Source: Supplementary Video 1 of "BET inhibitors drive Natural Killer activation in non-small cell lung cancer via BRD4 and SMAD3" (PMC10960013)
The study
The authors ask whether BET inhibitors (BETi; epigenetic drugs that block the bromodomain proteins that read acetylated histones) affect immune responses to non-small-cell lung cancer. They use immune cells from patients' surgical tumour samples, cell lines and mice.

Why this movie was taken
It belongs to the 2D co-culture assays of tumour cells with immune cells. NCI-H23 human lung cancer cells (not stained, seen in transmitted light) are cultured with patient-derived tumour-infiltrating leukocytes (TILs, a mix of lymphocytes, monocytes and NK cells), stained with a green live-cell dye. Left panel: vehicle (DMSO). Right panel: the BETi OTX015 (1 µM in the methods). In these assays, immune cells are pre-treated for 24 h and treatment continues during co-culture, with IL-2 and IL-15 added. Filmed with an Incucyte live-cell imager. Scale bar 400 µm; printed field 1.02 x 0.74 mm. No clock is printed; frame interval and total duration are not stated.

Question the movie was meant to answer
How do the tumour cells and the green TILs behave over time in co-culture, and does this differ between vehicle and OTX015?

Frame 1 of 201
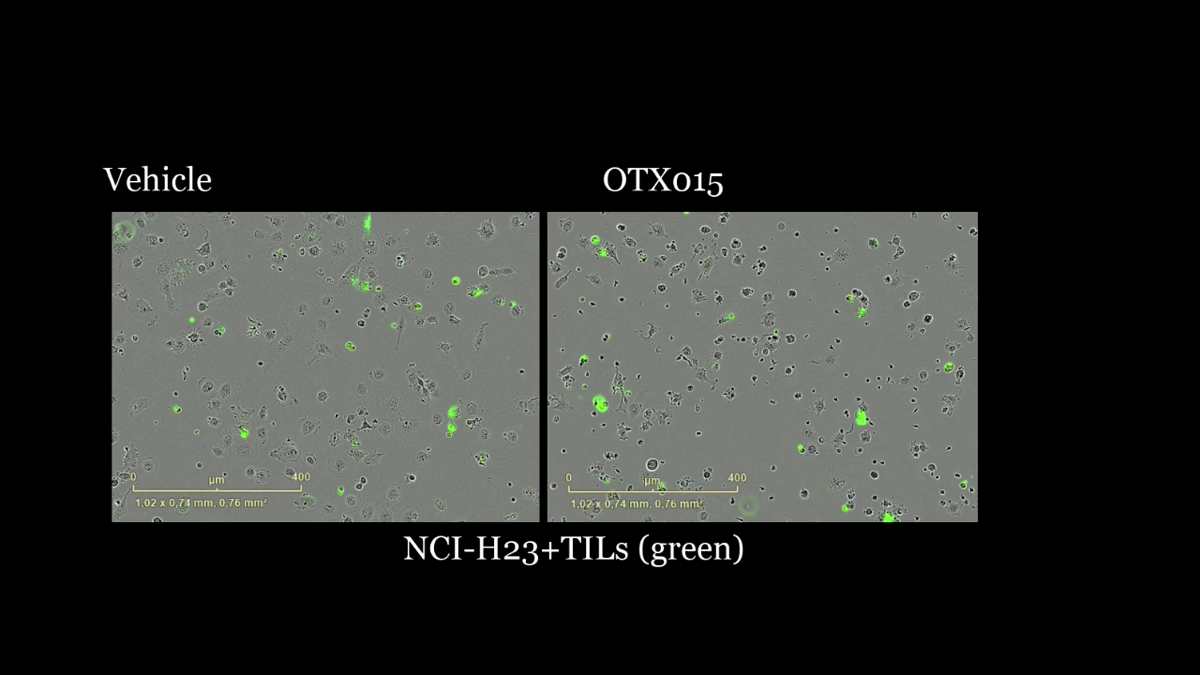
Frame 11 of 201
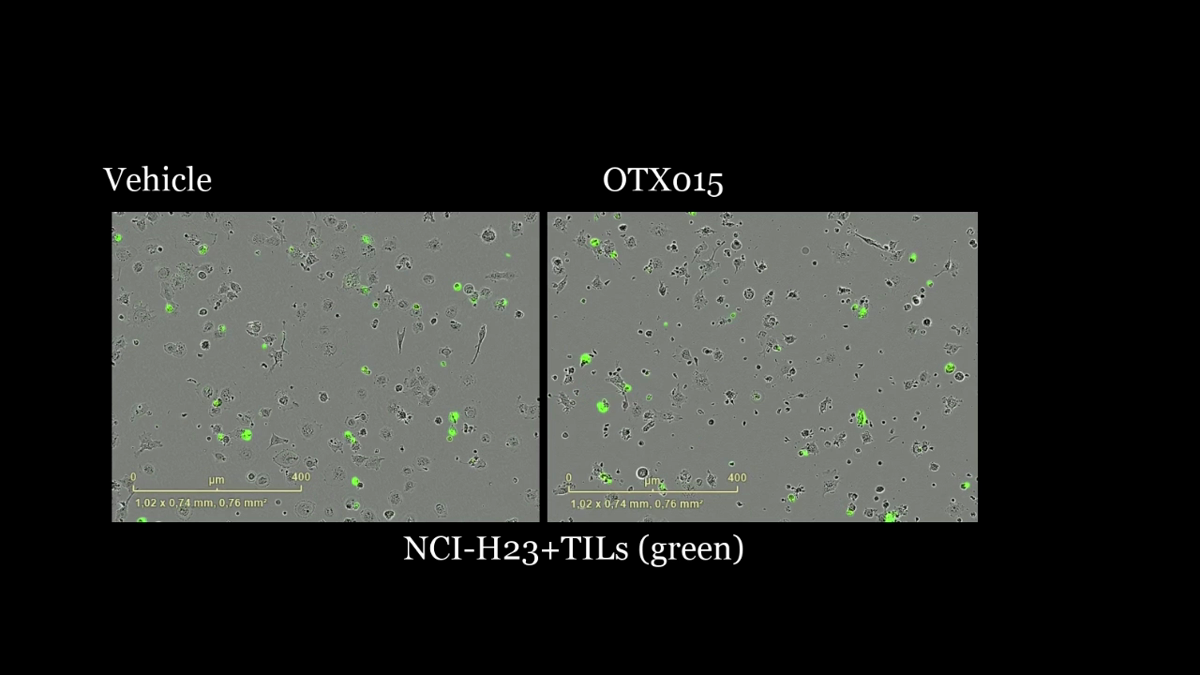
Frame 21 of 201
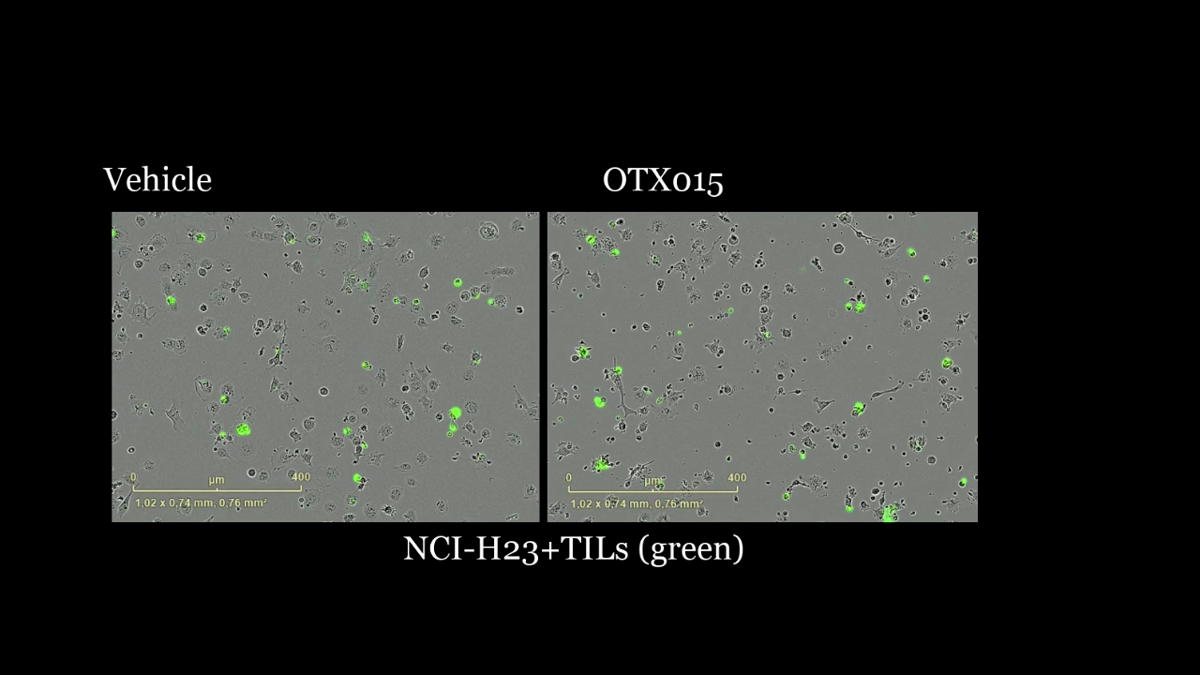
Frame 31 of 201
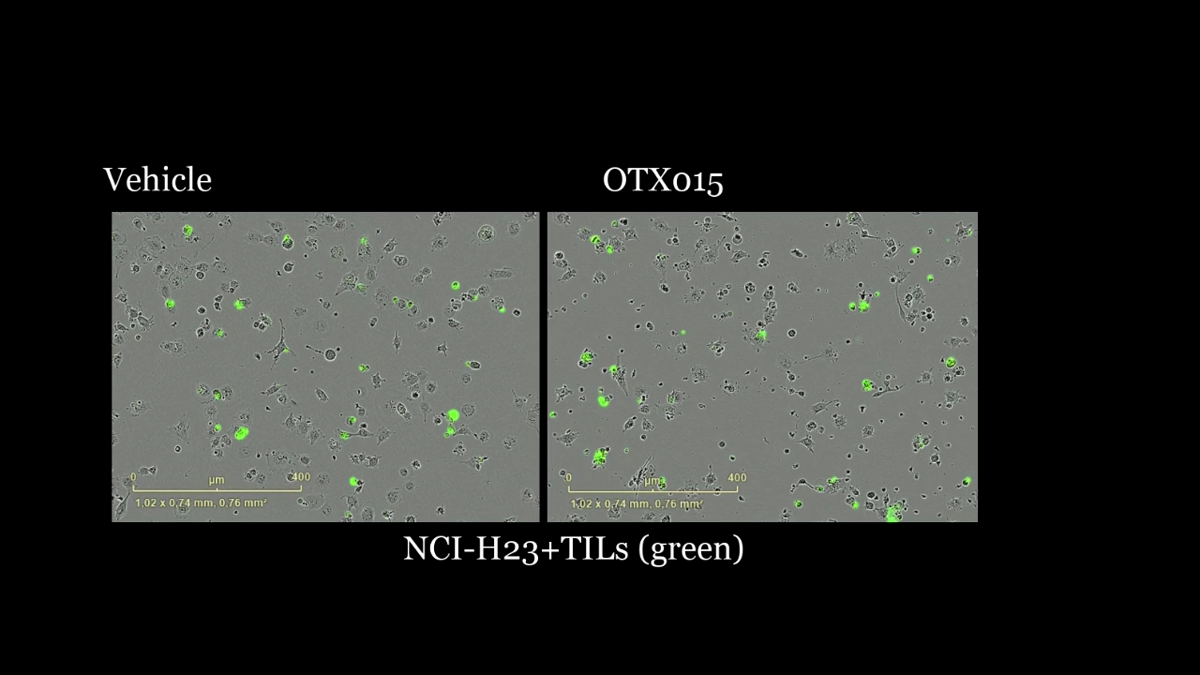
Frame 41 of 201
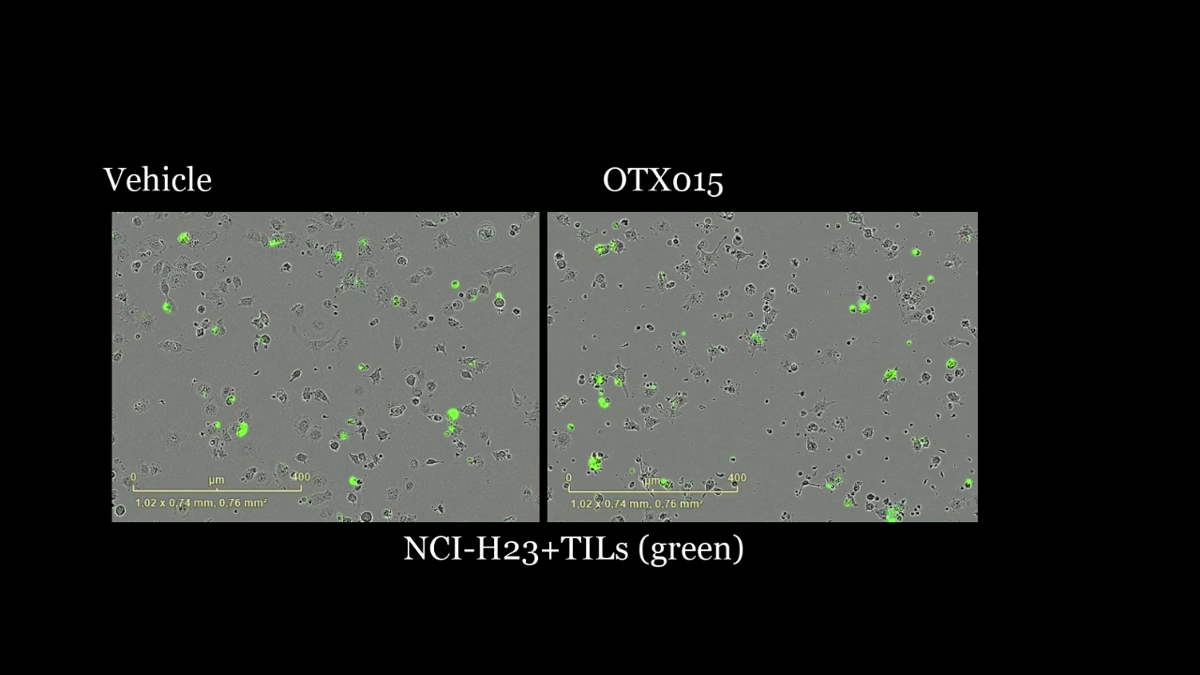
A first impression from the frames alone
A tumour cell contacted from early on appears to tolerate TILs for about 100 frames before rounding, ballooning and shrinking. The notes treat the spiny, process-bearing cell (frames 1-101) and the 'ballooned' cell (frames 121-181) as separate stories. In the contact sheets they share one site. A spread cell with a labelled TIL at its tip, neck or body keeps extending and retracting processes through frame 101. At that site it is contracted at 111, rounded with dye at its edge at 121-141, ringed by dark bodies at 151, ballooned at 161 and a lumpy dye-filled remnant at 171-181. If this is one cell, visible damage followed prolonged contact rather than a quick single hit. In other CTL systems, targets can need several sublethal hits before dying, and delayed death would fit that. Alternatives are slow direct BETi toxicity with an incidental TIL, or replacement of one cell by another between the widely spaced images. One cell cannot show a drug effect.

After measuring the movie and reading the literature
Tumour cell collapses after hours with immune cell
One drug-treated lung cancer cell carried a labelled immune cell for about 20 hours while staying spread, then rounded, ballooned and shrank, but it was the only one of eight long-contacted cells to do all of this, so the movie does not show that the immune cell killed it.

The tests needed to name the killer cannot be run here: no death dye, no filmed TIL-free drug wells, and about two hours between images. The tally that could be made speaks against a general rule: of eight OTX015 cells with a labelled cell on them for five or more images, one shows the whole sequence and four end spread.

That one sequence is real. In 19 of 19 distinct images a tumour cell above a stationary labelled pair can be followed. It is spread and process-bearing to image 101, contracted at 111, a bright sphere at 121-141, blebbed at 161 and a lumpy body at the end. A compact green cell is at its edge first and on it from image 11. Replacement is unlikely, though not excluded.

The file repeats each image about ten times. Nineteen two-hourly points in the paper's plot and the Video 3 clock suggest two hours per image, so '100 frames' is about 20 hours. Separate hits cannot be seen.

Evidence on cause is mixed. Another cell rounds within one or two images of a green cell arriving, and a lower-field cell rounds late after long contact. But a neighbour with long contact stays spread. Seven balloon-like bodies had no bright label within 21 um when they ballooned. This counter-evidence is also limited: only four are clean of other doubts, two of those already look abnormal at the start, and none balloons as late as the target. The final green look is not specific, because four of the seven label-free bodies turn green late. Rounding is not death: an unlabelled neighbour rounds and is then seen as two spread cells.

The paper reports the population effect. OTX015 alone slows NCI-H23; AnnexinV is 1.79% with drug, 3.88% with TILs, 6.16% with both. The authors say drug alone does not raise apoptosis, though a small shoulder appears in Suppl Fig 3. No single-cell timing was found in the parts read.

The nearest known result is keratinocyte killing after 21 h of CTL attachment on average (PMC4011687). Additive cytotoxicity in melanoma has a much shorter lag (PMC8410835). What remains is one unmarked example in a new setting. Observation confirmed for one cell; cause and multi-hit reading undecided; interest low.

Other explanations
1. BETi toxicity, TIL incidental (about 40%). For: label-free balloons; OTX015 alone cuts NCI-H23 confluence from about 2.15 to 1.4 fold. Against or weakening: of 7 sites only A1, C1, C2 and D4 are clean; B1 and D1 were weakly green at image 1 (4 and 9) and may be weakly labelled leukocytes, and D2 had label within 33 um at image 21. D4 and C2 already look abnormal at image 1. Only A1 and C1 balloon near images 61-81 and 0 of 7 as late as the target (161), so the 'same timing' refutation is not met. BETi alone did not raise NCI-H23 AnnexinV per the authors, although a small OTX015-alone shoulder appears in Suppl Fig 3D-E (my reading).

2. Failed division or death from a rounded state (about 20%, overlaps 1). For: bright sphere at 121-141; an unlabelled OTX015 neighbour is round at 91-101 and appears as two spread cells at 111; a contacted vehicle cell rounds at 41 and is spread at 51. Against: target contracted at 111 and never re-spread.

3. Cell replacement (10% or less). Against: checks.

4. Unlabelled immune cells: dark bodies touch the target early and at 151. Untestable.

5. Final green filling as a sign of attack: rejected. 4 of 7 label-free sites gain green late (B1 29, D2 41, D4 32, A1 11), and dim green in the panel rises 2527 to 8824 (images 11-181) against 4862 to 5312 in vehicle.

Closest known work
Nearest: PMC4011687 (passages opened): CTL on primary keratinocytes, contact-dependent apoptosis after prolonged attachment averaging 21 h, then blebbing. Same: long attachment, late death, blebbing, time scale. Differs: mouse antigen-specific CTL, non-tumour targets, caspase dye, many cells. Left as new: only the setting (one NCI-H23 cell, patient TILs, OTX015), without a death marker.

PMC8410835 (passages opened): additive cytotoxicity in melanoma; first-contact-to-death lag 1.8 +/- 1.5 h, nuclear-leak recovery median 49 min, hits within 50 min. Same: ineffective contacts before death. Differs: much shorter lag, several CTL, damage reporters; a 20 h lag does not fit neatly.

PMC7386628 (passages opened): simulated multiple-hit, delayed-onset killing; needs contacts tracked per target.

PMC6481332 (search opening only): JQ1 makes neuroblastoma more resistant to NK killing.

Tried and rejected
Automatic tracking and two segmentations followed wrong or merged objects; replaced by hand-centred segmentation. Misregistration rejected. Focus loss rejected, OTX015 gradient 5.2-5.6. Repeated frames found: 19 unique images. Green filling as a death marker rejected. Sites B1 and D3 are one object, counted once. My earlier 'at least seven uncontacted cells' is narrowed to 4 clean of 7. The contacted tally is by eye, unblinded and from selected tiles; no vehicle-versus-drug rate is claimed. In vehicle tiles about 3 of 3 long-contacted cells stayed spread for 10 or more images, one possibly round at 181.

